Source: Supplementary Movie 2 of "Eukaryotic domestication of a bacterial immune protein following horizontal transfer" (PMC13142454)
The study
The authors study TIR-domain proteins, a family used in immunity in many organisms, in the amoeba Dictyostelium discoideum. They express one of them, TirC, in several hosts and examine where it goes in the cell and how cells fare.

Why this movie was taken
It is one of the live recordings of TirC in its native host. The amoebae (an AX2-derived Tet-OFF strain) carry a plasmid for TirC without its N-terminal helix (ΔNT), tagged with mNeonGreen and induced by removing doxycycline. Green is the TirC ΔNT fusion; grey is brightfield. It is a single merged field. The population is polyclonal, so cells may differ in expression. The printed clock runs from 00:00 to 17:30, read as hours:minutes, about 10 min per frame. Time since induction is not stated. A scale bar is drawn, but its length is not given for the movie.

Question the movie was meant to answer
Where is truncated TirC in living amoebae, does its distribution change over time, and how do the shape, attachment and fate of cells with green signal compare with neighbours without it?

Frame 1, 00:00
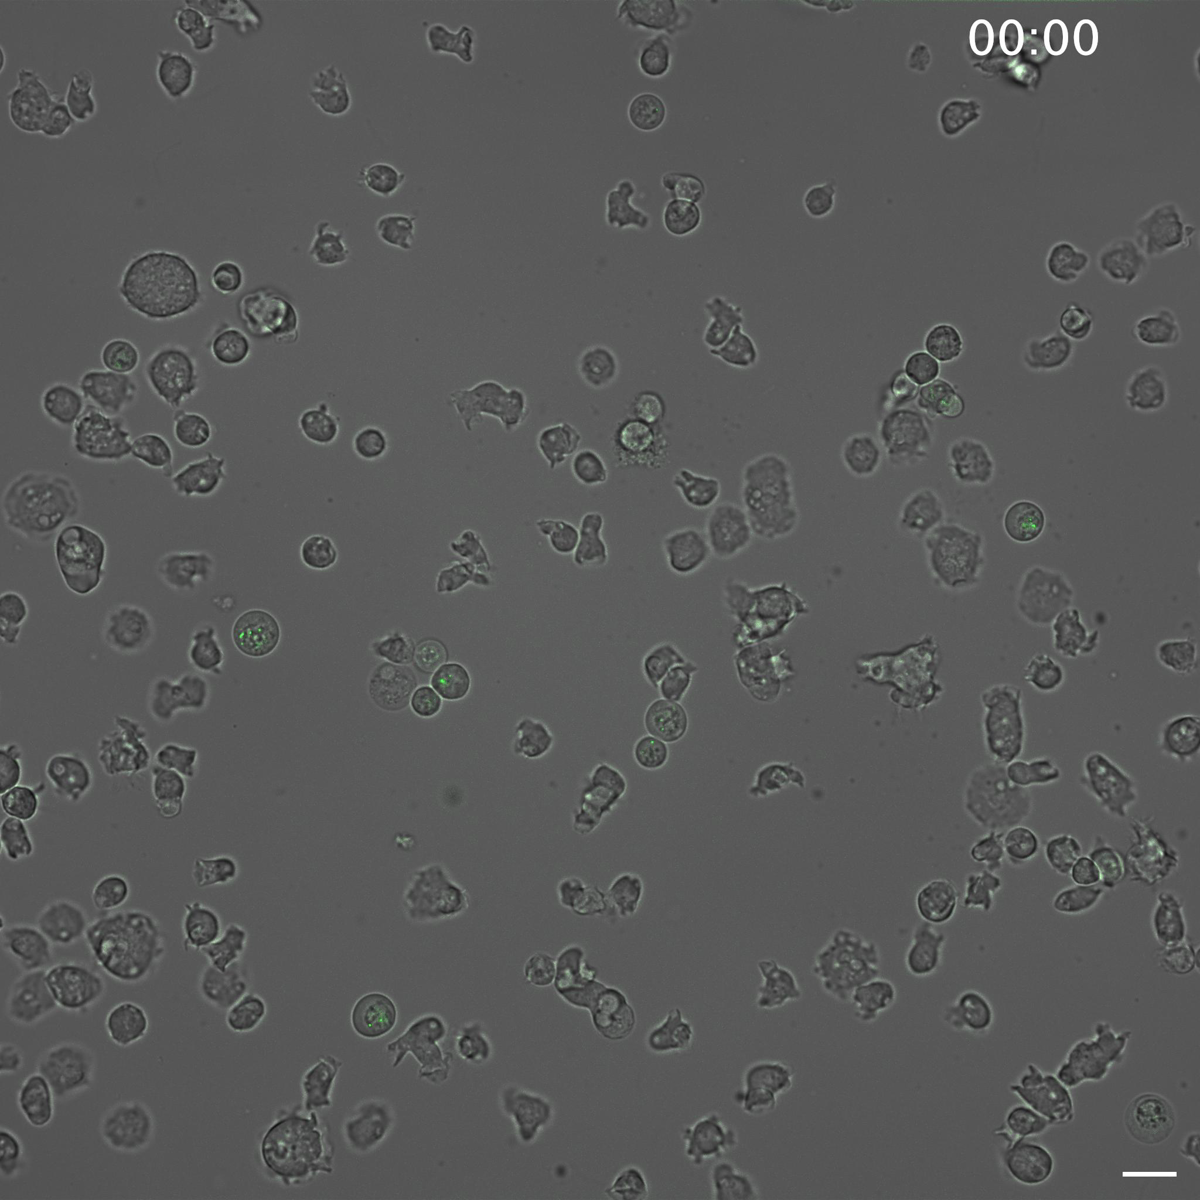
These are Dictyostelium amoebae, single cells that crawl by pushing out actin-rich pseudopods, grip the surface by transient contacts and, in axenic strains, feed by macropinocytosis. TIR domains assemble into oligomers, and many cleave NAD+ or act as signalling scaffolds; nematode TIR-1 forms visible puncta and its NAD+-cleaving activity rises when it multimerises (PMC8923663). Which of these TirC does cannot be read from location alone. Without doxycycline, the Tet-OFF transactivator drives TirC ΔNT-mNeonGreen, so the experiment asks where the protein goes without its N-terminal helix and what cells carrying it do. Weakly or non-expressing neighbours serve as internal controls.

Expression is already under way in a minority of cells. The fusion gathers in puncta and small clusters inside them, with no obvious rim at the plasma membrane; these could be protein assemblies or an organelle, and no marker here tells them apart. Most clear expressers are round and smooth-edged, whereas most cells without signal are lobed or spiky, as active, attached amoebae are. One punctate cell in a tight group is instead bulging and irregular, so signal and roundness are not inseparable. Some unlabelled cells are round too; division, weak adhesion or poor health could cause that. Very large cells without clear signal are probably multinucleate, common when cytokinesis fails. One amoeba sits on a field of loose granules, probably debris of a cell that died before recording. Faint diffuse signal there and in refractile, damaged-looking cells may be autofluorescence. One frame cannot show whether expression preceded rounding.

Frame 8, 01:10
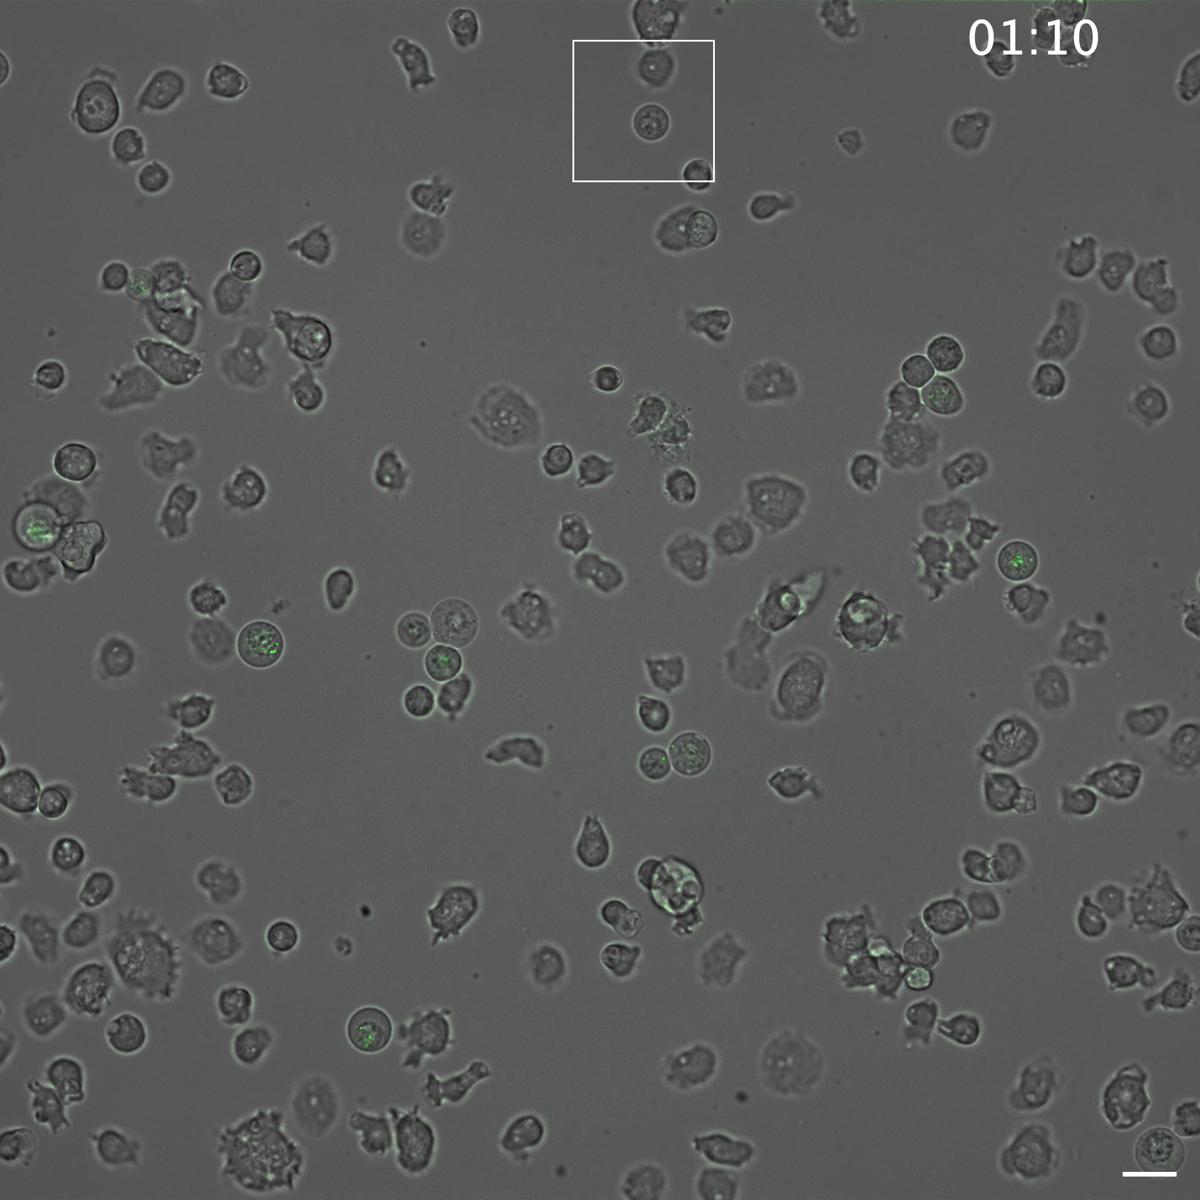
Most TirC ΔNT-expressing cells stay round and do not crawl through these 70 minutes, while unlabelled amoebae around them keep changing shape and reshuffling. This weakens division as the cause of their rounding, since mitotic rounding in *Dictyostelium* usually lasts only minutes and none of the followed expressers splits. Hardly any cell changes over the first printed ten minutes, so that interval was probably shorter in reality. The expressers still shift by up to about a cell diameter, and one touching pair turns around its contact without either partner spreading. That fits passive drift or jostling of weakly attached cells, probably with little productive pseudopod activity.

One expresser is different and informative. The punctate cell in the tight group bulges and changes outline until 00:40, then becomes a compact oval by 01:10. Its puncta were present throughout, so in this cell detectable fusion came before the loss of an active outline, although pressure from neighbours may have shaped it. A large expresser appears beside unlabelled cells, probably carried or drifting in.

The fusion stays in puncta and clusters, which rearrange without a lasting move to the rim; organelle movement or rotation of a loose cell could explain this. The smooth, round cell the authors boxed hardly moves. It shows a faint punctum at 00:00 and 00:10 and none afterwards, so it is probably a weak expresser or its signal left focus. The expressers remain intact, so their immobility does not yet indicate death.

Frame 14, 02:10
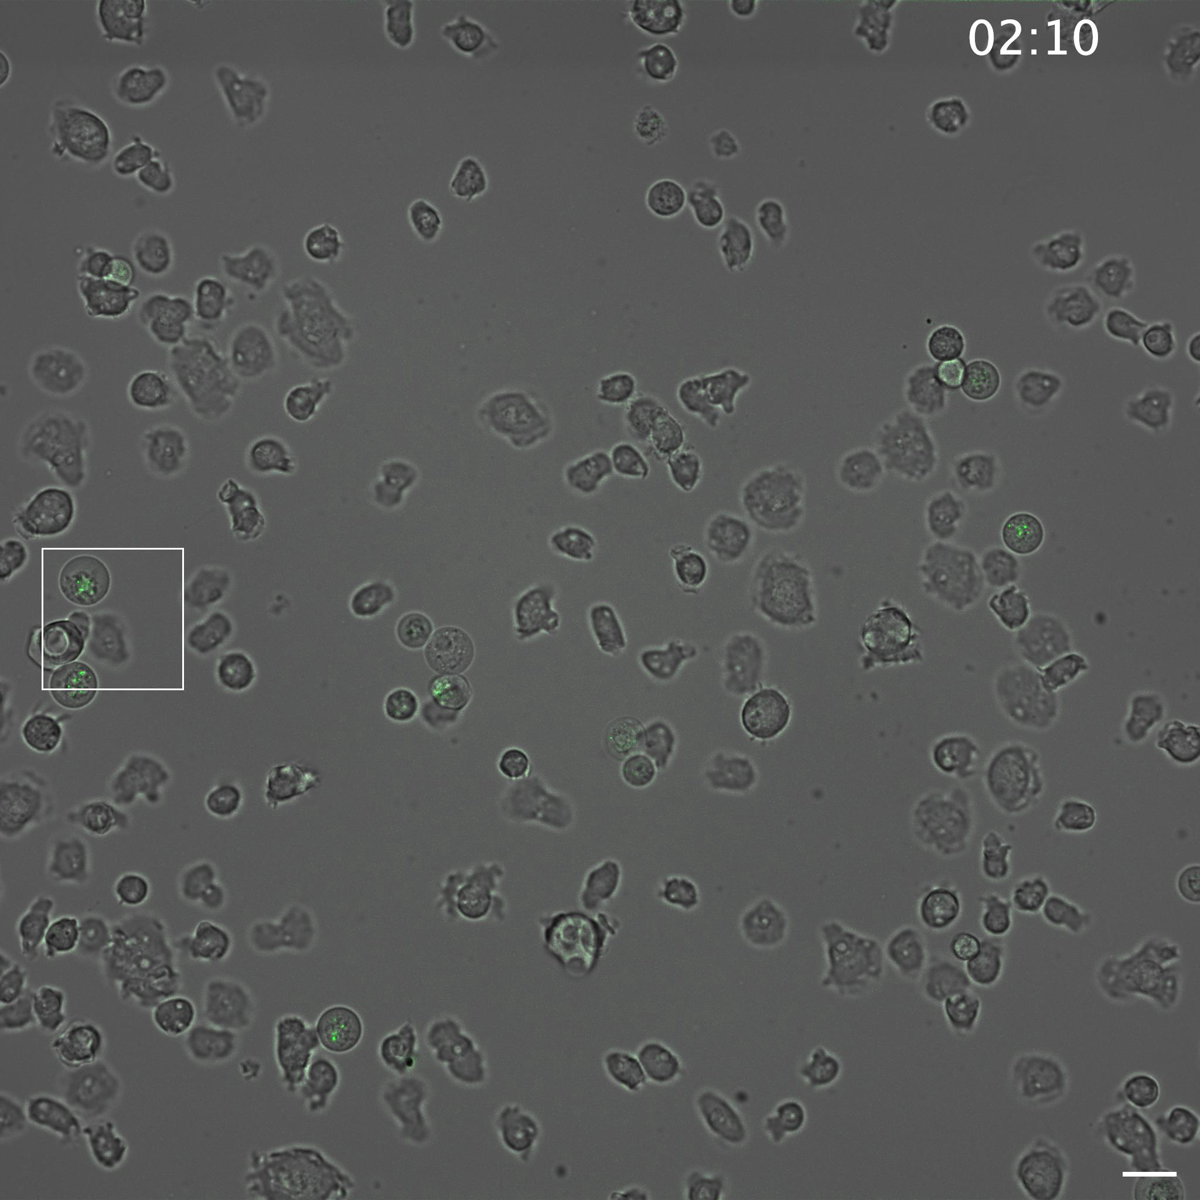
The smooth, round cell the authors boxed first has probably died. Between 01:10 and 01:20 it abruptly loses its crisp outline, its outlined width falls by about a sixth, and a granular body stays in place and never respreads. This fits rupture of the plasma membrane better than division or slow shrinkage, but without a permeability dye lysis is inferred. A few weak puncta of the fusion are visible over the remnant from 01:20, as a faint one was at the start, so this was probably a low expresser; signal this weak does not make TirC the cause.

The brighter TirC ΔNT-positive cells stay intact, and now their passivity shows directly. One sits still until a crawling, vacuolated amoeba without clear signal touches it, then travels several cell diameters and ends up beside that amoeba. The second boxed expresser shifts early, next to neighbours, then stays put once they leave. Traction thus probably comes from the neighbours, to which the weakly attached expressers may stick.

The punctate cell that was irregular in the first hour becomes smooth and fully round by 02:00, so this cell reached the passive state while already carrying the fusion. The fusion forms compact patches in some expressers, perhaps through coalescence of puncta, though cell rotation or focus could also explain it.

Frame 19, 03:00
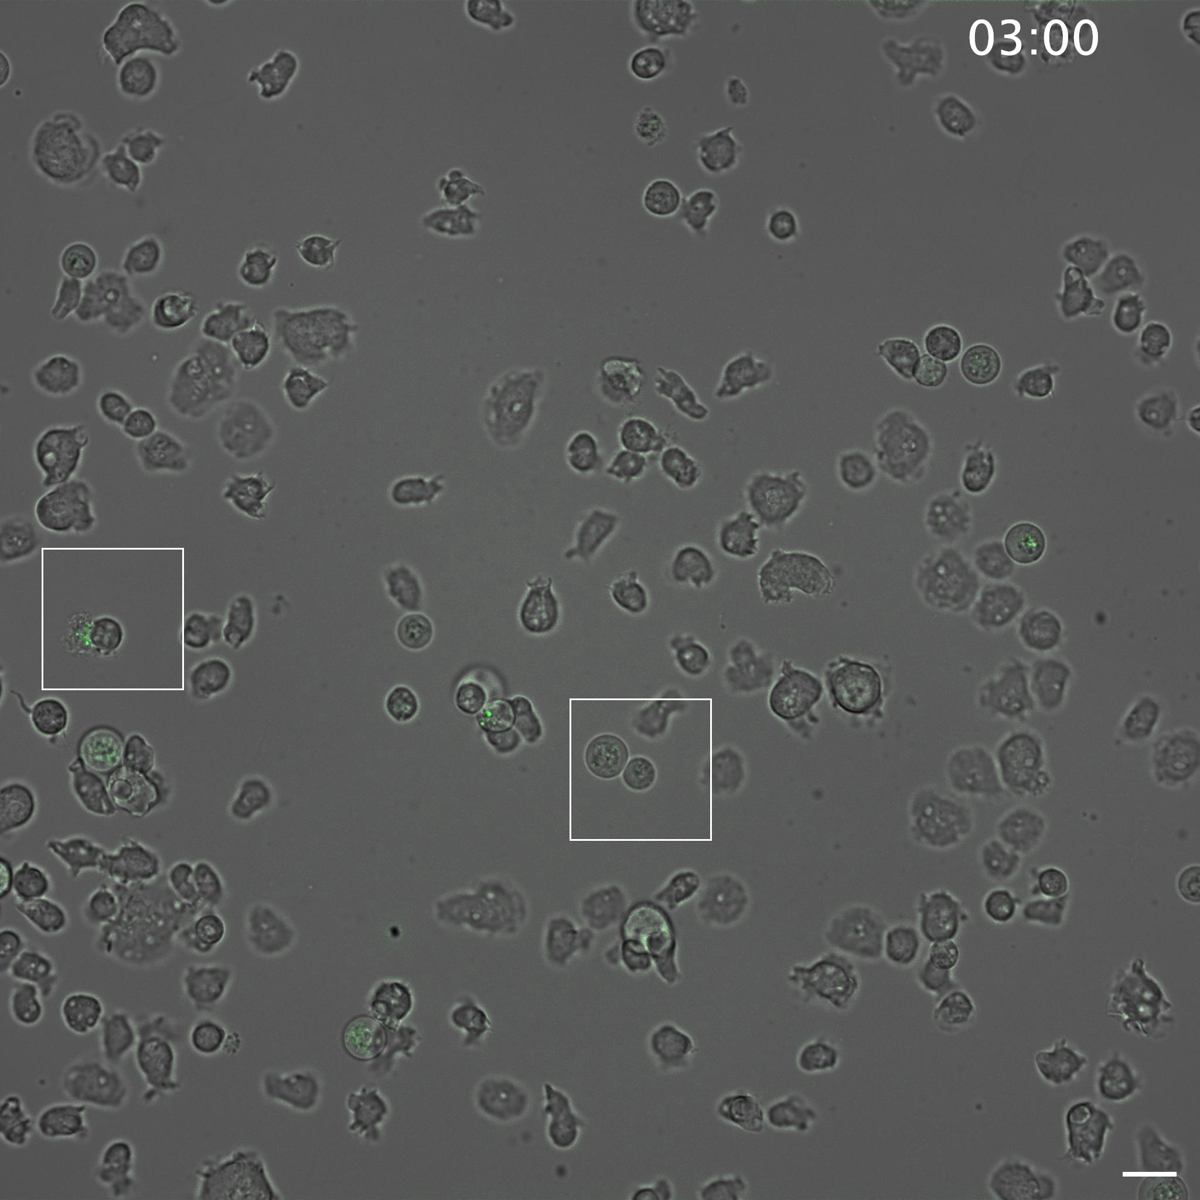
A bright TirC ΔNT-positive cell has now died, a firmer link between this kind of death and an expresser than the first, weakly labelled case. The boxed round cell is jostled by the vacuolated amoeba and another expresser at 02:20. By 02:30 its smooth outline is gone, and by 02:50 a granular, ragged remnant is left. Collapse within about one frame fits plasma membrane rupture, as in the earlier boxed cell. Crowding may have strained a fragile cell, or merely coincided with its failure.

The fusion's puncta remain in the remnant rather than dispersing, so this pool is probably held in stable assemblies or on membranes, not freely soluble. An unlabelled amoeba is against the remnant by 02:50 and still touches it at 03:00; engulfment is not visible.

The companion expresser stays round and intact while displaced among mobile neighbours, so expression does not kill cells in step. Differences in dose or timing could explain that. The newly boxed round pair, weakly punctate most clearly in the larger cell, remains intact. The larger cell rolls from one side of the smaller to the other as an amoeba touches it around 02:10, then neither moves once left alone, again placing the traction in the neighbour.

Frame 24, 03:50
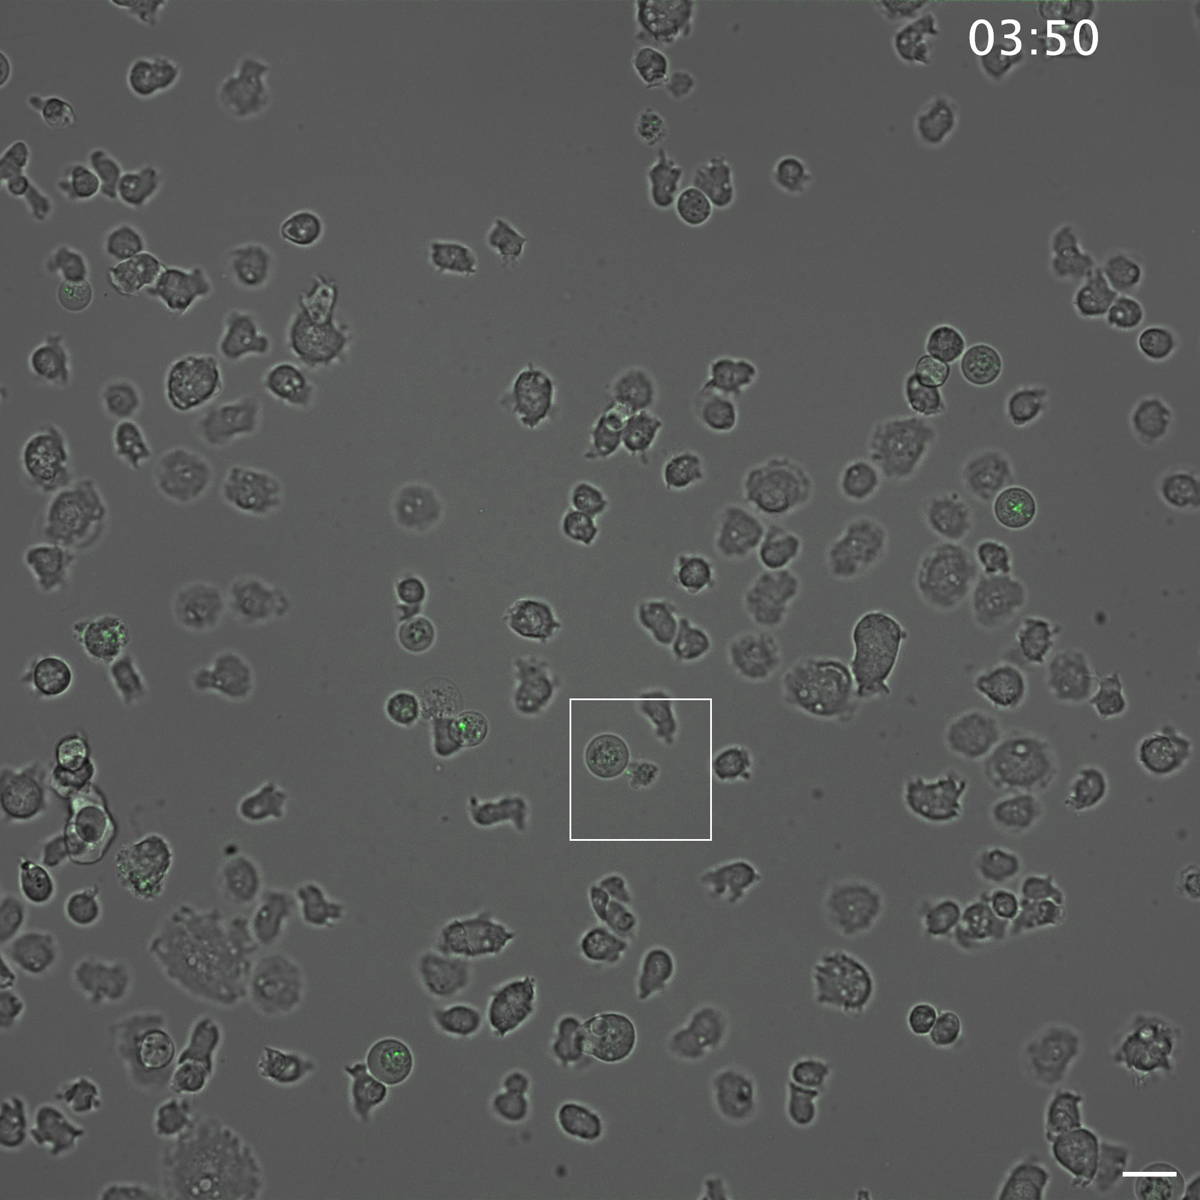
The round cells keep dying one at a time, and crawling amoebae now gather around what they leave. The large TirC ΔNT-positive cell beside the vacuolated amoeba, probably the earlier companion expresser, is smooth at 03:20 and ragged by 03:30. The smaller boxed cell holds its outline until 03:40, then is a granular remnant at 03:50, while its touching partner stays intact. Such long stability followed by collapse within one frame again fits membrane rupture. The smaller cell's signal is too weak to link its death firmly to TirC.

The amoeba touching the first remnant merges with it from 03:10, and fusion puncta then sit over and around its body. A second amoeba does the same with the new remnant. *Dictyostelium* are professional phagocytes, so this is probably adhesion followed by partial uptake, though brightfield cannot separate engulfed material from material stuck outside. Punctate signal on a lobed, active cell may therefore be acquired, not expressed. Other bright expressers remain round and intact, their puncta still internal.

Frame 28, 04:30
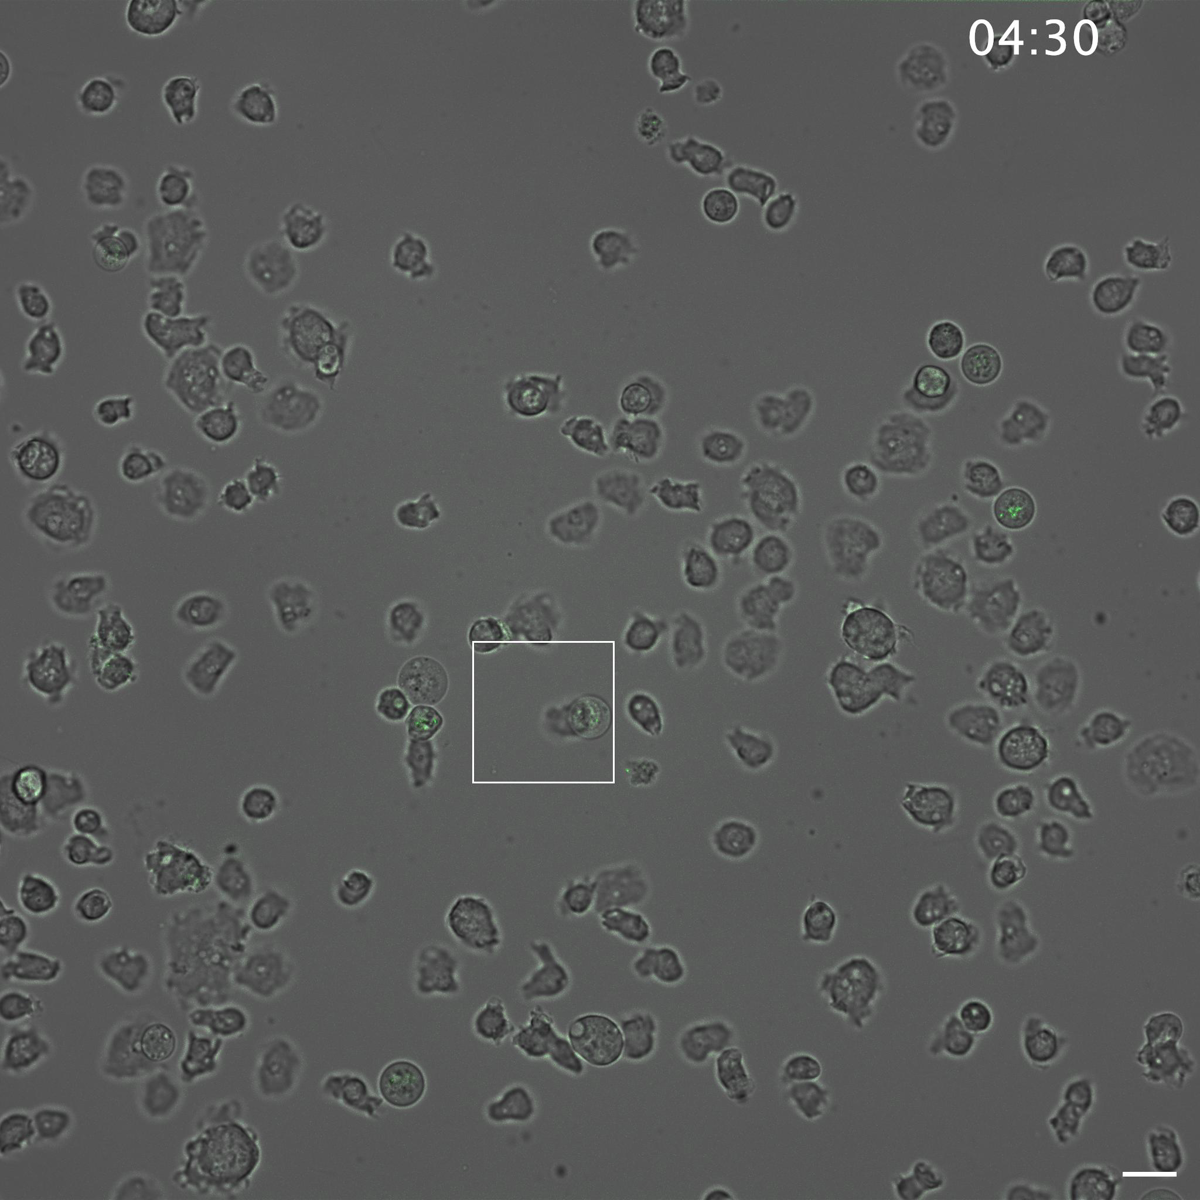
A weakly punctate round cell at the upper side of the nearby cluster dies, and its remains are picked up almost at once. It is smooth and stationary until 04:00, has lost its rim as an amoeba touches it at 04:10, and is a small granular body on that amoeba from 04:20. Contact at the moment of collapse leaves open whether the amoeba strained the cell or merely arrived then, and brightfield cannot show whether the debris is inside.

The boxed TirC ΔNT-positive survivor stays intact for at least 40 minutes after its partner collapsed, so death in one cell did not quickly follow in its neighbour. It rests beside the remnant until an unlabelled amoeba approaches at 04:10. By 04:20 they touch, and the expresser is drawn about a cell diameter away while the remnant stays put. Again the neighbour probably supplies the traction. The amoeba partly overlaps the expresser at 04:30, but the outline remains smooth and puncta persist, so crawling beneath it or early phagocytic contact fits better than completed uptake. The remnant keeps a few puncta and is not visibly consumed.

Within the cluster, the brighter expresser's compact patch persists until 04:20, then appears as several puncta at 04:30. The fusion's clusters are thus probably rearrangeable, although rotation or focus could mimic it. The other bright expressers remain round, with internal puncta.

